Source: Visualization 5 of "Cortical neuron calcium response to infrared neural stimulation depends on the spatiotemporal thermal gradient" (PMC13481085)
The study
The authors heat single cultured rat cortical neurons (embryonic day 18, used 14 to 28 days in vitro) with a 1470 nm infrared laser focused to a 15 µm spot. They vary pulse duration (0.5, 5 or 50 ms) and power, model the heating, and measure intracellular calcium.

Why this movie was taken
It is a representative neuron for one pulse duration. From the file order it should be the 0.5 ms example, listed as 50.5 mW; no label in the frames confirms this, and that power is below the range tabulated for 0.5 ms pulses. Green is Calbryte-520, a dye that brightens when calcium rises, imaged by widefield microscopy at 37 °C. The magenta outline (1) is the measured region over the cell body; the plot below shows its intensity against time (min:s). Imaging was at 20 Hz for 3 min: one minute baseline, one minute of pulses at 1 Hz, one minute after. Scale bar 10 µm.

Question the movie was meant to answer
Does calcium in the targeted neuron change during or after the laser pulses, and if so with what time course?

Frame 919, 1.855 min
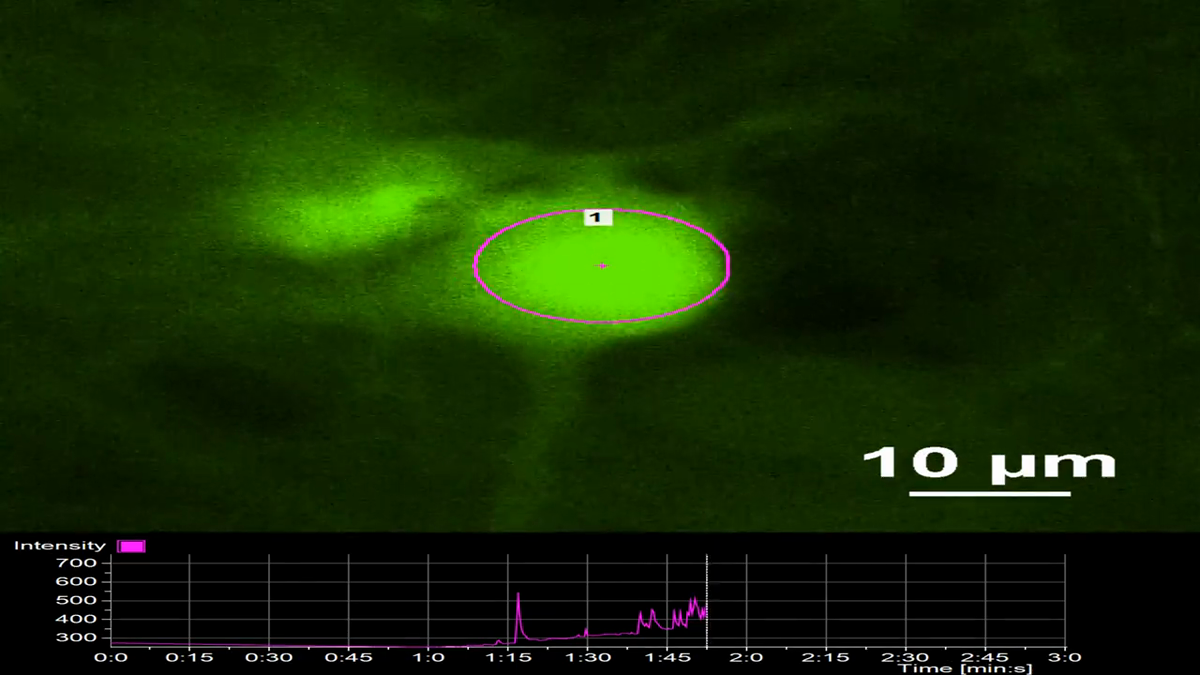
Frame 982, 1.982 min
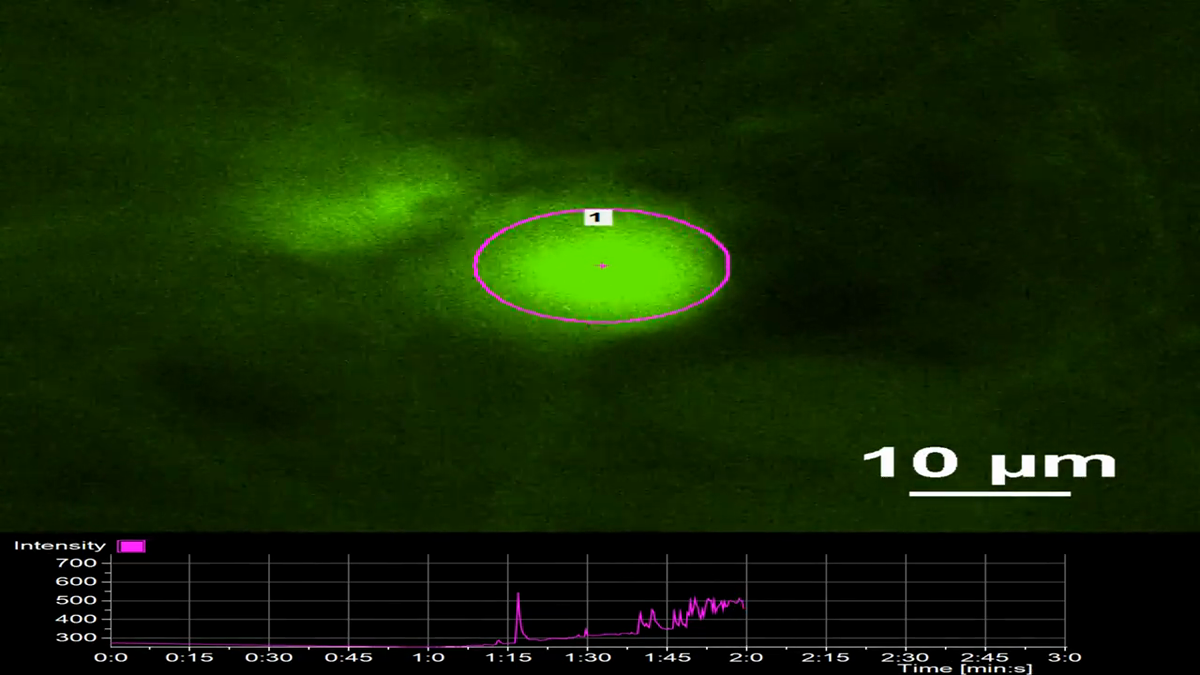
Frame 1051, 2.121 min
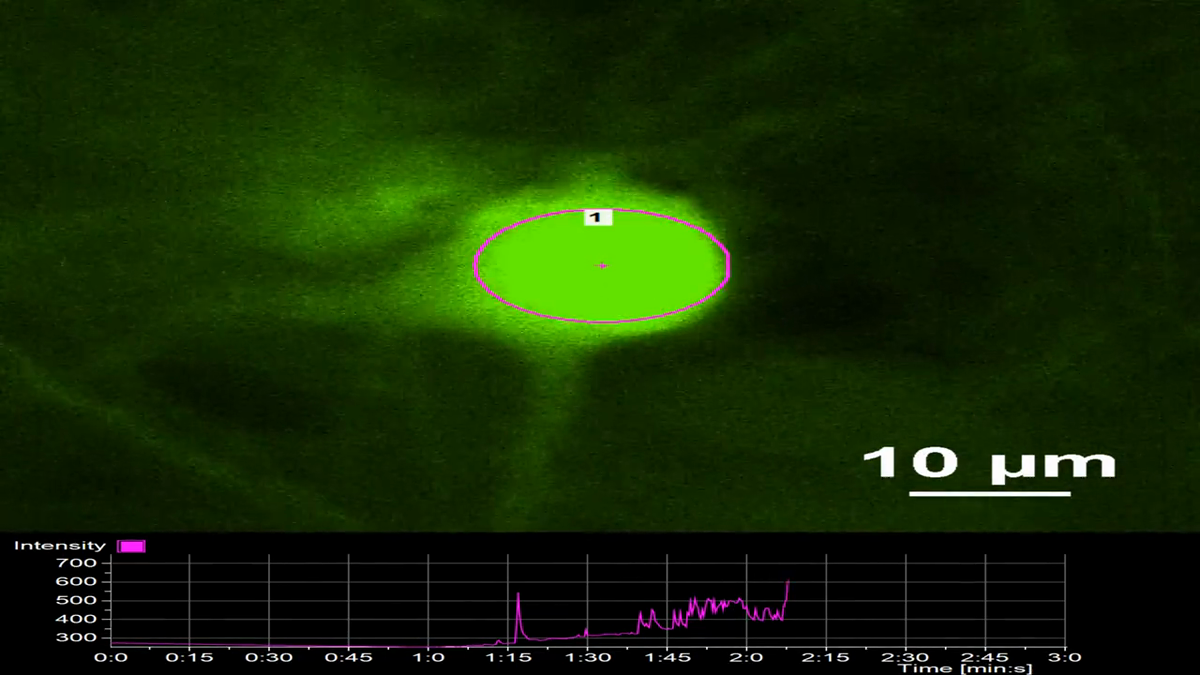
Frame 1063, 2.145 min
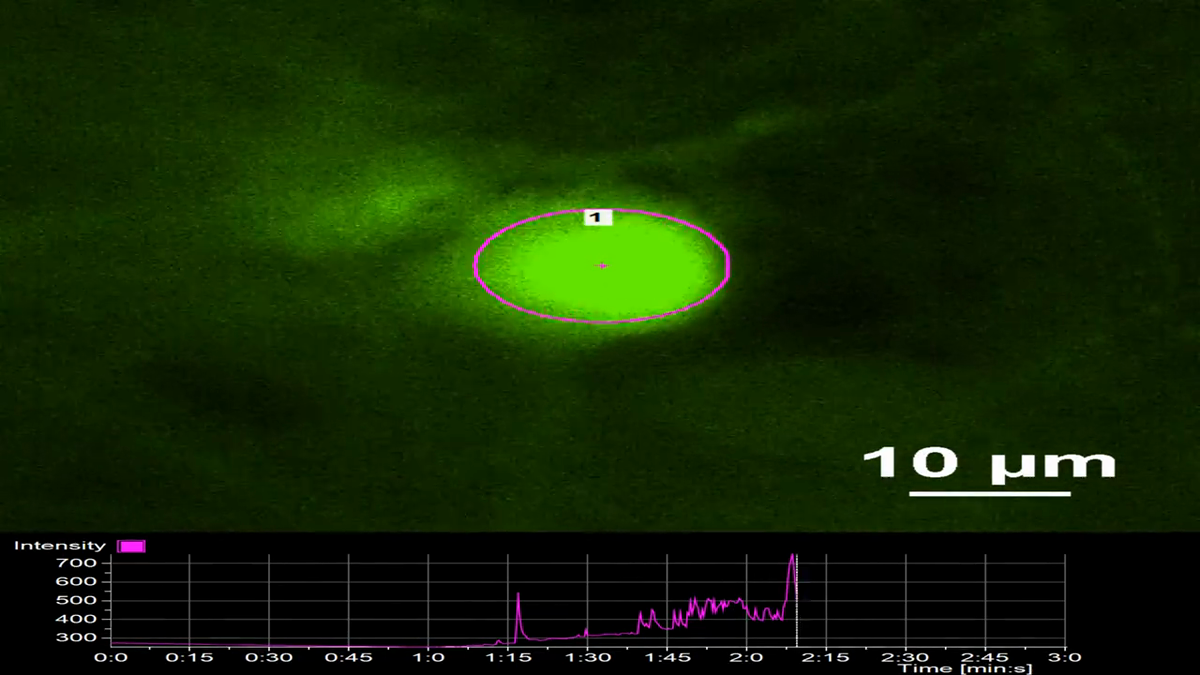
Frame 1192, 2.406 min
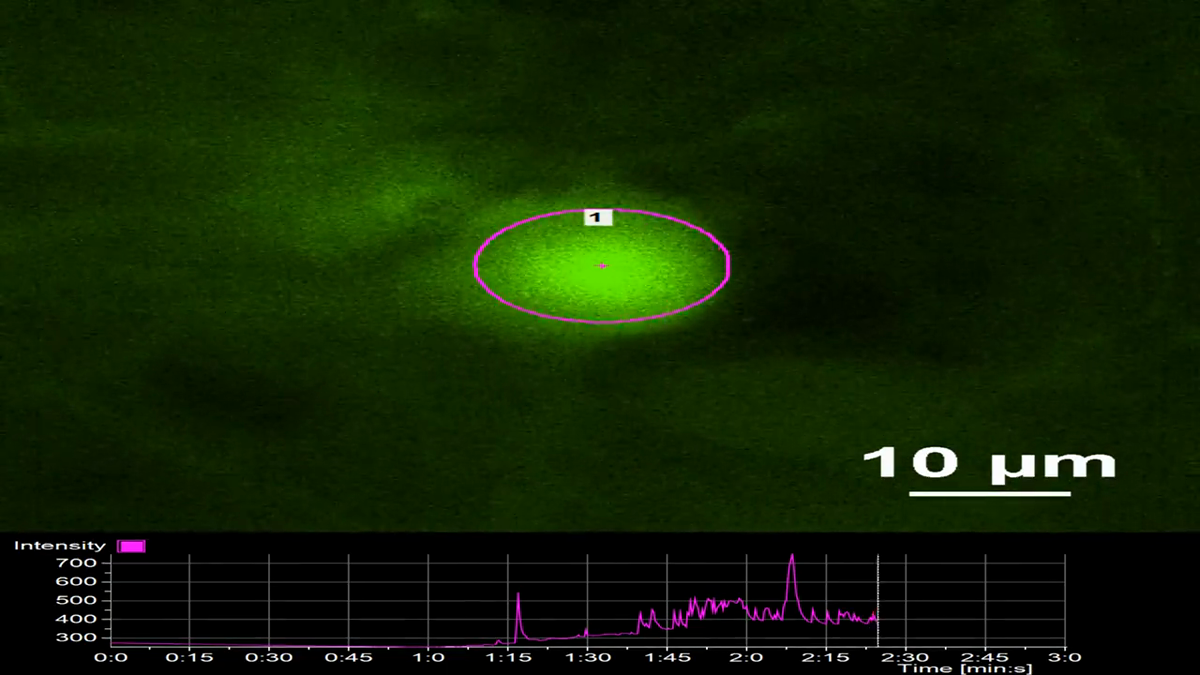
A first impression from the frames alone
The largest calcium transient comes about 8 s after the last scheduled pulse. Seen: the soma reaches about 750 near 2:08, above every event during the pulses, with the thick process lit, then falls to about 500 within about a second. Known: heat from one brief pulse should be gone by then. Inference: excitability may outlast heating, through residual calcium, a lasting inward current or potentiated input. Another idea is rebound: heat can open some potassium channels (TREK/TRAAK type) and inactivate sodium channels, so pulses could both excite and restrain the cell, and their end could release a larger burst. One event could also be a chance spontaneous burst.

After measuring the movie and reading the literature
Largest calcium event follows laser pulses, cause open
In this one heated neuron the brightest calcium event comes about 8 seconds after the laser should have stopped, but it rides on already raised calcium within a longer run of activity and overlaps flashes in nearby nerve fibres, so a chance burst in a still-active cell is likelier than a rebound at laser offset, though neither cause was tested.

First, the limits. This is one event in one cell, with no laser marker, sham or synaptic block, so no cause can be shown. The evidence for network drive is modest.

The observation holds. The plotted trace peaks at about 743 near 2:08, about 8 s after the scheduled end, with processes lit, and falls to about 500 within a second. The trace is unsaturated and no kept frames repeat. But its rank owes much to a raised floor: the increment is 330 units against 266 for the event near 1:16, 1.24 times, and by the paper's own rule the two are nearly equal (0.94, 0.88). It is longer and stepped, as if bursts added up.

It is part of a longer change. The soma had no sharp onset in its baseline minute, became active during the schedule, and stayed active to about 2:31. Activity outlasting the pulses is seen; that the laser caused it is inferred.

Remote fibres flashed three times during the event, a clustering found in 0.9% of windows. Yet I chose that window after seeing the event, and the flashes were smaller than the baseline median (268-340 against 374, without bleaching correction). Soma onsets met a flash in 12 of 31 cases after 90 s (null 6.1, p = 0.009), 7 of 19 after 120 s (p = 0.03), and 5 of 17 without this event. Flashes came with a soma step in 0 of 26 baseline cases and 8 of 12 after 120 s, but random times then gave 48%. Network input is plausible, not established; an intrinsic burst is the main rival.

A rebound at offset is less likely. The cell was highly active at 108-119 s, other events fill the gap, and modelled heat is gone within milliseconds. Neither of two other neuron movies repeats the timing, though both used other pulse lengths: V3's tallest event is at 146 s and field-wide, V4's in baseline. The paper's Fig. 5A for 22 reactive 0.5 ms cells shows no visible clump of tall peaks 5-10 s after offset. Slow restraint built up over the train is not excluded. Nor are late pulses: the 1 Hz test worked only in V4.

The paper plots post-train peaks and reports retained calcium but names no such event. The nearest opened study, PMC13557455, finds spine calcium activity persisting after infrared pulses without ionotropic glutamate receptors, which does not favour synaptic drive. What remains new is one event's timing and a possible change in one cell's responsiveness. Pooling event times over cells against shams would settle it.

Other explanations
1. Cell-intrinsic burst or store release in a hyperexcitable cell, without network drive (about 28%). For: 12 of 19 post-120 s onsets lack a detected remote flash; the paper finds basal rises without external calcium. Against: coincident flashes at this event; stepped rise with lit processes fits electrical firing.
2. Rebound at laser offset (about 8%). For: timing and rank. Against: the cell was highly active, not restrained, at 108-119 s; several events fill the 8 s gap; 0 of 2 other movies agree (other pulse lengths); Fig. 5A, 0.5 ms, reactive group n = 22 cells, shows no clump of tall peaks at 5-10 s after offset (visual reading). Modelled heat relaxes in under a millisecond (text; Fig. 2C). A slow restraint accumulating over 60 pulses is not excluded.
3. Pulses past 2:00 (about 3%). V4's trace is locked to 1 Hz in the train only (31 against 1.4). The main trace shows no lock in train (1.0) or after (1.4), and V3 none in train (0.75; post 3.0), so the test fails in 2 of 3 movies and cannot exclude this here.
4. Display or focus artefact (about 1%).

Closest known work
Nearest opened: PMC13557455 (passages): calcium activity in dendritic spines of cultured cortical neurons persists after infrared pulses, mostly out of step with laser and soma. Same: activity outlasts heat. Differs: spines not soma, GCaMP8f, not mediated by ionotropic glutamate receptors (which does not favour synaptic drive).
PMC13481085 (source, opened): retained calcium and peaks after the train plotted.
PMC11125280 (passages): delayed 5-10 s population peak in contralateral cortex after infrared trains in vivo; different scale.
PMC8105372 (queried, only a reference-list match). PMC5567348 (queried, no match). PMC3795681, PMC8516856 (abstracts only): spontaneous bursts are normal in cortical cultures.
Left as new: only the timing of one somatic event, and one cell going from 0 of 26 to 8 of 12 flashes accompanied by soma steps, with the random-time caveat.

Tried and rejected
Pixel brightness of soma and of its halo as amplitude (saturated); plotted trace used. 1 Hz locking as laser clock (works in V4 only). Total-field fibre measure and second component of a check (rose with soma events); replaced by remote-fibre template in a check. My earlier wording 'strong network burst' and 75% dropped: flashes were moderate and coincidence modest. First seconds of digitised traces are false (legend box). Searches for infrared rebound firing found none; weak evidence of absence.

